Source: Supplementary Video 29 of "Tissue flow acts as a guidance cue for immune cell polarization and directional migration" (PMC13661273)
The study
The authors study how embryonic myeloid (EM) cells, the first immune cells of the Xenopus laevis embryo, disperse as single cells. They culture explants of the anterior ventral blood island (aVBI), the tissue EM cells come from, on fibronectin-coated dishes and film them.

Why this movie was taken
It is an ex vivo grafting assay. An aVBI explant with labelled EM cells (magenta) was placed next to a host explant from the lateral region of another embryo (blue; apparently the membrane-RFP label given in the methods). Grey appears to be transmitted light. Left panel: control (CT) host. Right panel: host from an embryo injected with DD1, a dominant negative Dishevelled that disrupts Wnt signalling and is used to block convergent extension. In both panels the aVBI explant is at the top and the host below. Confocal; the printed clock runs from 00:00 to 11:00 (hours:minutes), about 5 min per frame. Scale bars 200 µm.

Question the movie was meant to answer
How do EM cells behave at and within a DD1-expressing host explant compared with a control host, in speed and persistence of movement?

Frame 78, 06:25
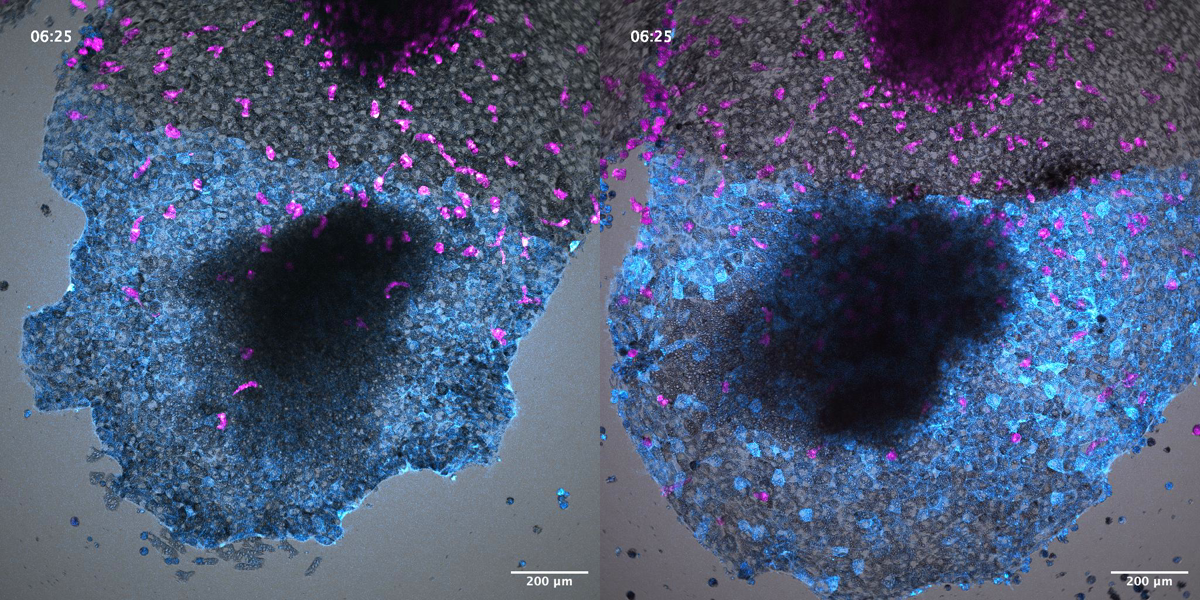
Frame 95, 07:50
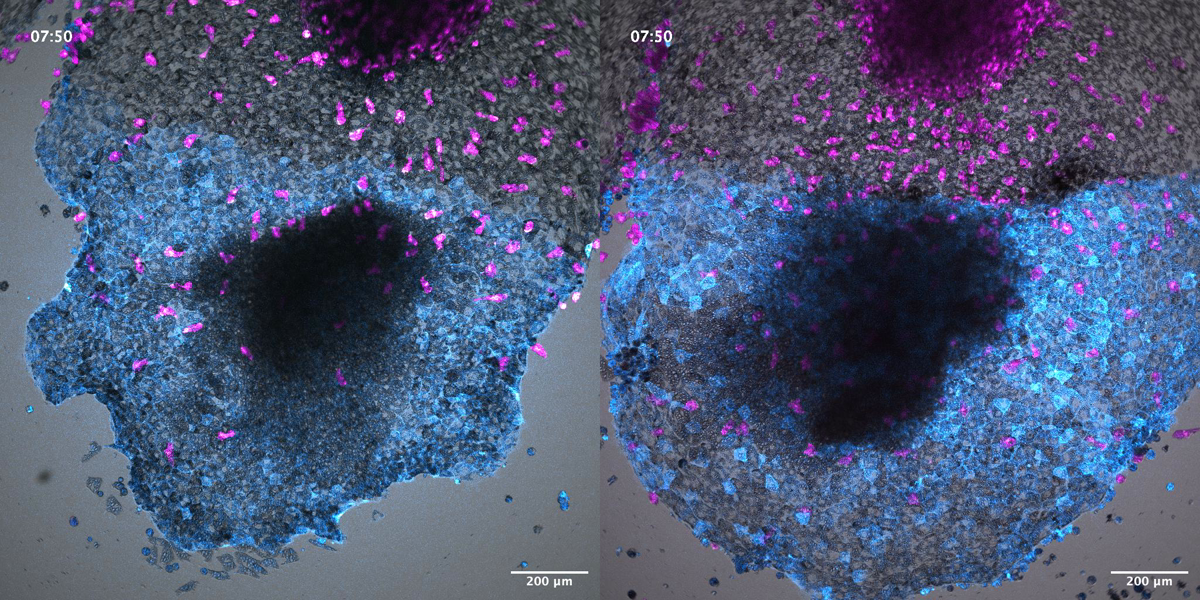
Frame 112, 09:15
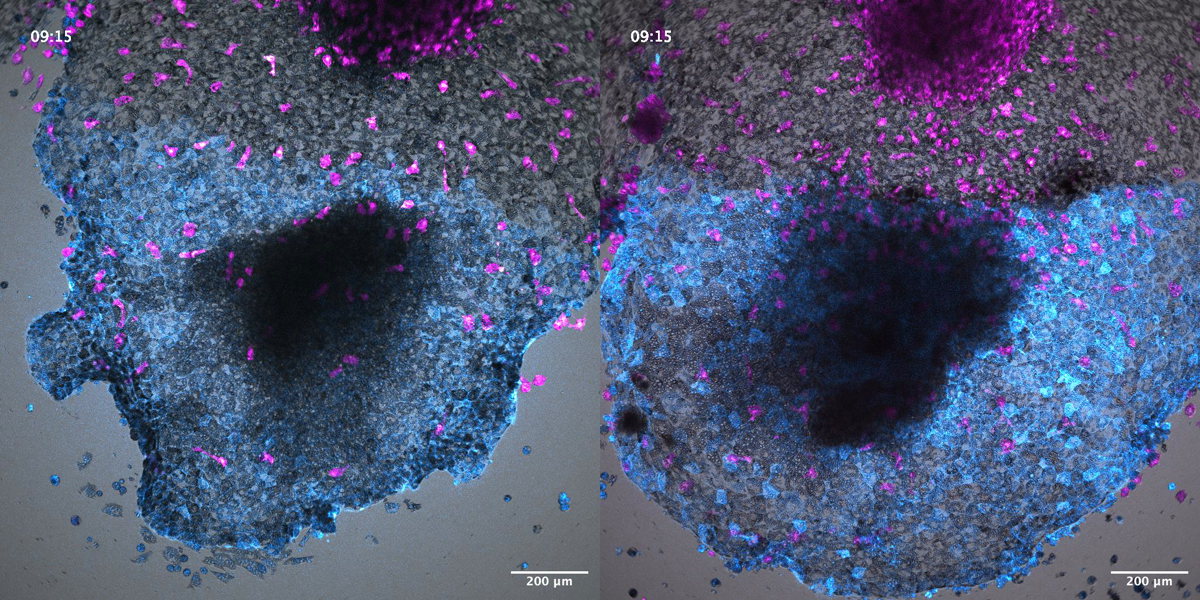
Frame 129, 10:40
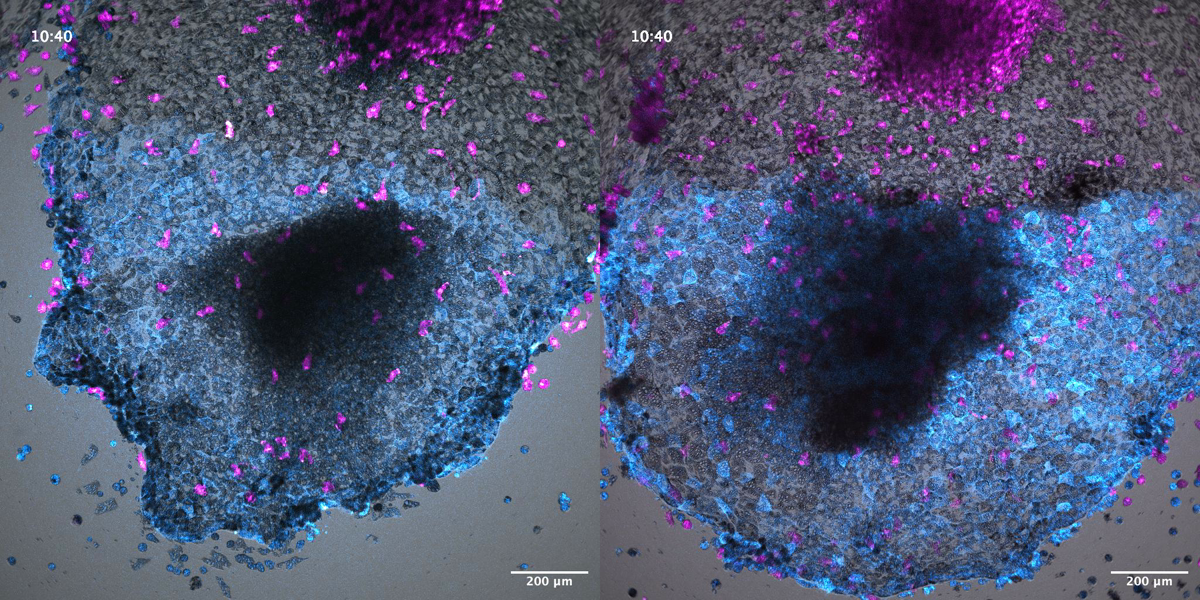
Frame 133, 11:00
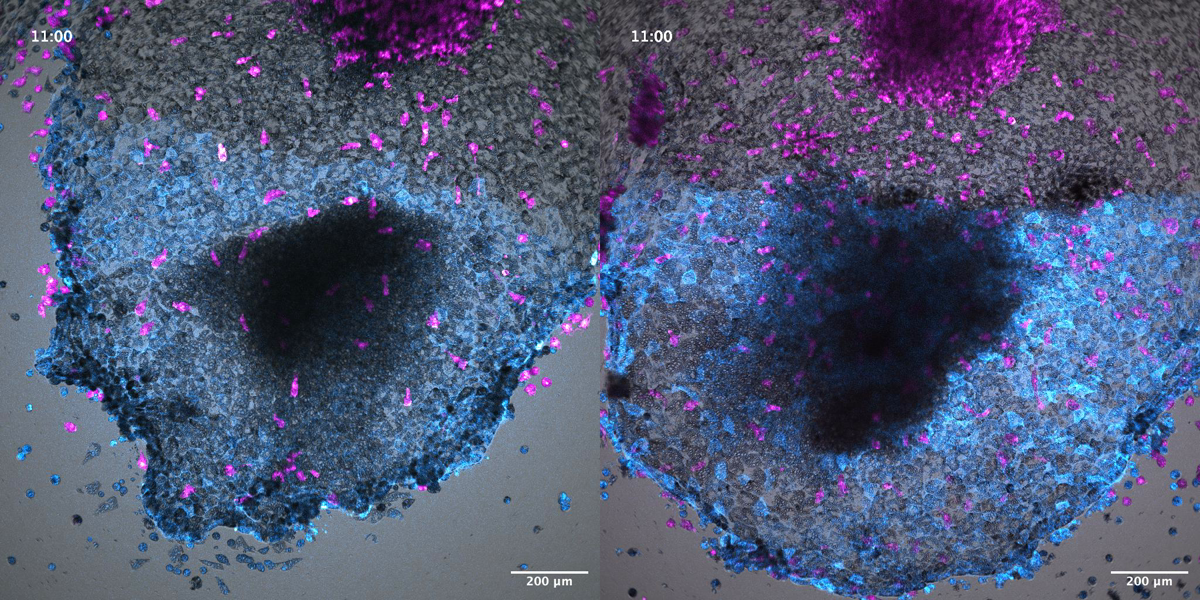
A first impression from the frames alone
EM cells that leave the sheet stay beside it and build a file along its edge. Seen: single EM cells pass the margin from about 06:45, linger, and become a loose file of about half a dozen by 10:40 without dispersing over the bare fibronectin. They are alive, since they spread and stretch. Inference: the host sheet may release an attractant or provide matrix, or EM cells may need confinement between cells and substrate to migrate. Margin retraction also exposes cells passively, but does not explain why they fail to crawl away.

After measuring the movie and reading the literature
Immune cells linger after leaving the tissue sheet
About eight embryonic immune cells gathered along the edge of a skin-like tissue sheet after reaching or leaving it; cells outside move less far than cells inside in this movie, which fits their known loss of shape and direction without the covering tissue, but what holds them at the edge was not tested.

Embryonic myeloid cells migrate within a spreading ectodermal sheet. The first reader noticed that at one free edge of the control host they come out, stay, and line up without dispersing.

The gathering is real. From about 06:55 single cells reach the right margin, and by the end about eight sit in a loose chain along it. Three of these were traced back and travelled 136-157 µm net to the margin or beyond it, so uncovering by retraction is not the main cause for those three; the others were not traced. Rim cells also appear at the left control margin and the DD1 margin, and round the whole explant in Video 11.

The stronger claim, that exited cells stay beside the edge, does not hold. Five of ten outside tracks began more than 60 µm off it, and four of ten moved 59-103 µm on bare dish. In Video 3 free cells spread to about 350 µm. Confinement is therefore not an absolute need for movement.

Outside cells are slower here. Median half-hour displacement is 11-14 µm against 39 µm deep inside, from 4 control and 7 DD1 outside tracks. But displacement is already halved just inside the rim, and in Video 3 outside cells move as far as inside cells or farther, in line with the paper's higher mean speed for free cells. Slowness is thus a feature of this movie and the Video 11 rim, not a rule.

The cause is untested. Loss of the ectoderm's polarising and guiding effect is the best inference. The source paper shows that free cells are round, less persistent and not radially directed, lose polarised myosin on crossing the boundary, and become faster and more persistent under glass. The authors tell reviewers that shape changes at once on escape, in all experiments. 

Attraction is unlikely but not excluded. All five far tracks ended nearer the edge, though at most three clearly moved. Against it, Video 3 shows no drift toward the sheet, Video 11's edge count is similar before and during flushing, and the paper's attractant tests were negative for cells inside. Adhesion to the edge or a bound cue remains open.

I saw no figure images, because none were supplied; Fig. 6f,g, which shows this experiment, is known from its legend only. The rim is not described in the passages I read, and native tracks stop at the edge. What is left as new is a small descriptive point, most simply a consequence of a reported effect.

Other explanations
1. Soluble attractant from the sheet (about 10%). FOR: all 5 of 5 tracks that began more than 60 um off in movie 29 ended nearer the mask edge (150 to 37, 141 to 41, 112 to 82, 77 to 43, 83 to 78 um). Part of this is the mask moving (1296 itself moved only 17 um net, 1222 only 7), so at most three (817, 837, 1954) translocated clearly. AGAINST: 5 of 5 tracks that began near the edge ended farther out (same call, partly a selection effect); in Video 3 the signed edge-distance change is within about 1 SEM of zero in 7 of 8 outside classes and is away from the sheet... see sign note: a check scored the change as positive toward the sheet, and fragmented-panel far cells late gave -6.7 +/- 2.7 um, i.e. away; in Video 11 cells within 30 um of the edge number 46-60 before and 50-61 during flushing, though this band includes cells still inside. The paper's apyrase, anti-CSF1R, flushing and PTX tests show no change in persistence but concern cells inside explants.
2. Adhesion to, or a bound cue on, the edge (about 20%). FOR: rim cells touch the margin and each other; few cells lie 30-60 um outside in Video 11 (0-3 per sampled frame); heparanase slows and disorients EM cells inside. AGAINST: detached 1222, 1296 and 1954 also moved little (7, 17, 39 um). 
3. Passive exposure by retraction (about 5% as main cause). FOR: contracted dark margin late, about 25 um retraction at one normal. AGAINST: 3 of about 8 cells traced actively to the margin. 
4. Late-culture decline or damage at the rim (about 5%). FOR: dark rounded cells at the margin late. AGAINST: rim EM cells extend processes. 
5. Absolute need for confinement to move: rejected, free cells spread to about 350 um in Video 3 (90th percentile 357 um).

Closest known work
Nearest: PMC13661273 (opened; source paper). Same: EM cells leaving the explant, rounding, less persistence and direction. Differs: free cells reported as faster on average, and no rim described; what is left as new is only the gathering along the edge. PMC12264731 (opened): mouse macrophages migrate persistently and radially on entering agarose confinement, and faster than unconfined cells on fibronectin; differs as the reverse step, adult cells, artificial confinement. PMC13607135 (not opened; abstract opening): same Xenopus cell type, metabolism. PMC8423822 (not opened): melanoma confinement switch.

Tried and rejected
First detector marked non-magenta host texture; replaced with an absolute threshold. Sheet mask absorbs edge cells, so the file was counted by eye. Retraction profile on two normals rejected, mask includes rim cells. Same-track inside/outside speed comparison failed, too few deep-inside points. Flush onset automatic estimate frame 34; by eye the asterisk is absent at 32 and present at 44. Random-spread argument kept only as compatible, since it is partly circular.

